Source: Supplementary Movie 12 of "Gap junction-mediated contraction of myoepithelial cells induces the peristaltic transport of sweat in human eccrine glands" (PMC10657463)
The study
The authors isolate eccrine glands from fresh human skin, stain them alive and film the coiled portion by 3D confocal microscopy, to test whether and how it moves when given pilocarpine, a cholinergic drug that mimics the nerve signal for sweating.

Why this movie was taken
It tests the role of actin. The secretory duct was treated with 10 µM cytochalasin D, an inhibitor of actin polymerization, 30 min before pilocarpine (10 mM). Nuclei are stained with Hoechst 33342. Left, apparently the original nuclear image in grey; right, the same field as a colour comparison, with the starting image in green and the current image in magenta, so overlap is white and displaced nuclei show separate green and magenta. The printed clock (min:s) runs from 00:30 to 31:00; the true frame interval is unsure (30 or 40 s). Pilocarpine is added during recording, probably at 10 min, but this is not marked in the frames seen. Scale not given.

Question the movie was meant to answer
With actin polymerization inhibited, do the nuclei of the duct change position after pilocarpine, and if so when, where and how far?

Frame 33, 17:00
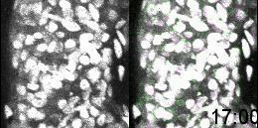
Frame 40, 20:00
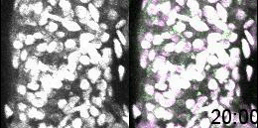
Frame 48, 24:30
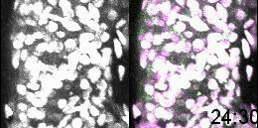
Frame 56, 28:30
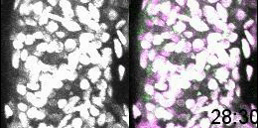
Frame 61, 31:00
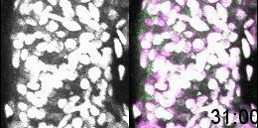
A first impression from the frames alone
Haze fades where nuclei sharpen most: possible axial shift or roll of the tubule. Seen: on this flank the nuclei gain the most signal and change from grainy, soft shapes to crisp ovals, while adjoining diffuse haze increasingly favours the starting image. Near the slender nuclei on the other side, the faint background instead tends to favour the current image. Uniform extra dye binding would not readily lower the haze beside brighter nuclei. Inference: the plane now cuts this flank nearer the nuclear centres, through a focus change, a tilt, or a slight roll of the tubule about its long axis. If the tissue itself moved, a residual out-of-plane response could survive actin inhibition and be missed by a lateral reading.

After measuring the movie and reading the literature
One side of a duct slowly changes focus
In one sweat-gland tube whose actin was blocked, nuclei on one side slowly changed in and out of focus from about 19 minutes onward, more likely a small tilt or settling of the specimen than a response to the drug, although neither cause could be tested.

The cause of this change cannot be tested here: there is no z stack, fixed tissue or inhibitor-only control. What can be tested is whether the pixels changed as described.

They did, in part, in one duct and one movie. After removing in-plane movement, overall tone and smooth brightness gain, 48 of 141 patches on the flank side still differ from the start (25 brighter, 23 dimmer), against 14 of 179 in the rest and 0 of 320 at mid-movie. Brightening nuclear profiles sit beside dimming gaps. The same method absorbs a synthetic shift and the larger motion of the atropine movie.

Several measurements go against the first description. Background truly outside the duct is flat, as is the dark gap by the slender nuclei. Contrast did not rise on the flank; it fell elsewhere. The neighbouring fifth of the field changes as often as the flank itself (21 of 61 against 27 of 80), so this is a gradient across the duct rather than an edge event. Growing saturation may inflate residuals.

A gradient fits a small tilt, settling or focus change of the specimen, my leading reading at 50%. A roll is disfavoured because the opposite flank changes little. An inward creep of 0.2-0.3 pixel on the flank alone leaves room for real tissue movement (20%). But the change leaves its earlier range only at about 19:30, some nine minutes after the probable drug time, whereas control ducts respond soon after pilocarpine.

Intensity handling is a serious rival (25%). Brightness rises about 20% everywhere, including outside the duct, and the authors bleach-corrected this movie after a reviewer questioned its colours. Movie 8 (nicotine) also brightens on one side with no Z displacement reported, but there 9 patches gain and only 1 of 337 loses.

No clear repeat was found: Movies 7, 8 and 15 give 10 of 344, 10 of 337 and 11 of 221 patches; contracting Movie 6 cannot decide.

The paper says the colour comparison "remained white", while its 30-minute panel shows the coloured rim. The modest lesson is that lateral colour comparison on one bright, corrected plane cannot exclude small out-of-plane change. The uncorrected stacks (2 um steps) could settle it.

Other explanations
1. Tissue-driven out-of-plane movement left after actin block, about 20%. For: begins after the probable drug time (10 min), local, small inward shift. Against: divergence leaves its earlier range only at about 19:30 and climbs steadily to the end, while control curves steepen soon after pilocarpine (Figs 5b, 6k). Missing test: no inhibitor-only or fixed control.

2. Bleach correction plus uneven bleaching or dye redistribution, about 25%. For: authors bleach-corrected Movie S12 and Fig. 6j; gain rises about 20% everywhere, including nuclei outside the duct; Movie 8's one-sided magenta is attributed by the authors to quenching with no Z displacement; Hoechst leaves bright outer cells and brightens inner ones in spheroids. Against: gains sit beside losses from equal starting brightness, and Movie 8 has 9 gain but only 1 loss patch of 337. Cannot be excluded if haze and nuclei bleach differently; the raw, uncorrected data would be needed.

3. Roll about the long axis, about 5%. Predicts change on the opposite flank as well; little is seen (2% gain, 8% loss pixels after flow). One plane cannot show direction in z, so disfavoured, not excluded.

4. Plain refocus of the same content: adding sharpening lifts flank R2 only from 0.812 to 0.819.

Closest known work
Nearest: PMC10657463 (source, opened). Same movie; Fig. 6j shows the coloured rim without comment; Fig. 6g,h reports nuclei moving towards the lumen in contracting, uninhibited ducts. What is left as new is only the measurement that the change is not in-plane movement or uniform gain.
- PMC1977212 (opened, passages): Hoechst 33342 redistributes in spheroids over hours. Same dye; different system and time scale.
- PMC5472168 (opened, passages): time-lapse baseline drift from background bleaching. Same class of intensity artefact; no axial tilt.
- PMC5943362 (abstract only): focus must be maintained in long live recordings. Same general problem.
- PMC6028591 (abstract only): oxytocin-driven lacrimal acinus contraction. Related biology only.

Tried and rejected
- One tone curve for the whole field: explains 51% of the change, leaves the flank pattern.
- Pure in-plane shift, checked on a synthetic shift and the atropine movie.
- Sharpening alone.
- Noise: 0 of 320 patches at mid-movie.
- 'Confined to the flank': rejected; the neighbouring fifth changes equally often.
- Haze well outside the tubule: flat.
- A faint disc suspected of appearing in the centre: flat, 108->109.
- Global phase correlation: noisy; replaced by per-zone least squares.
- Movie 6 as a control for axial change: unusable because of contraction and 13-16% saturation.

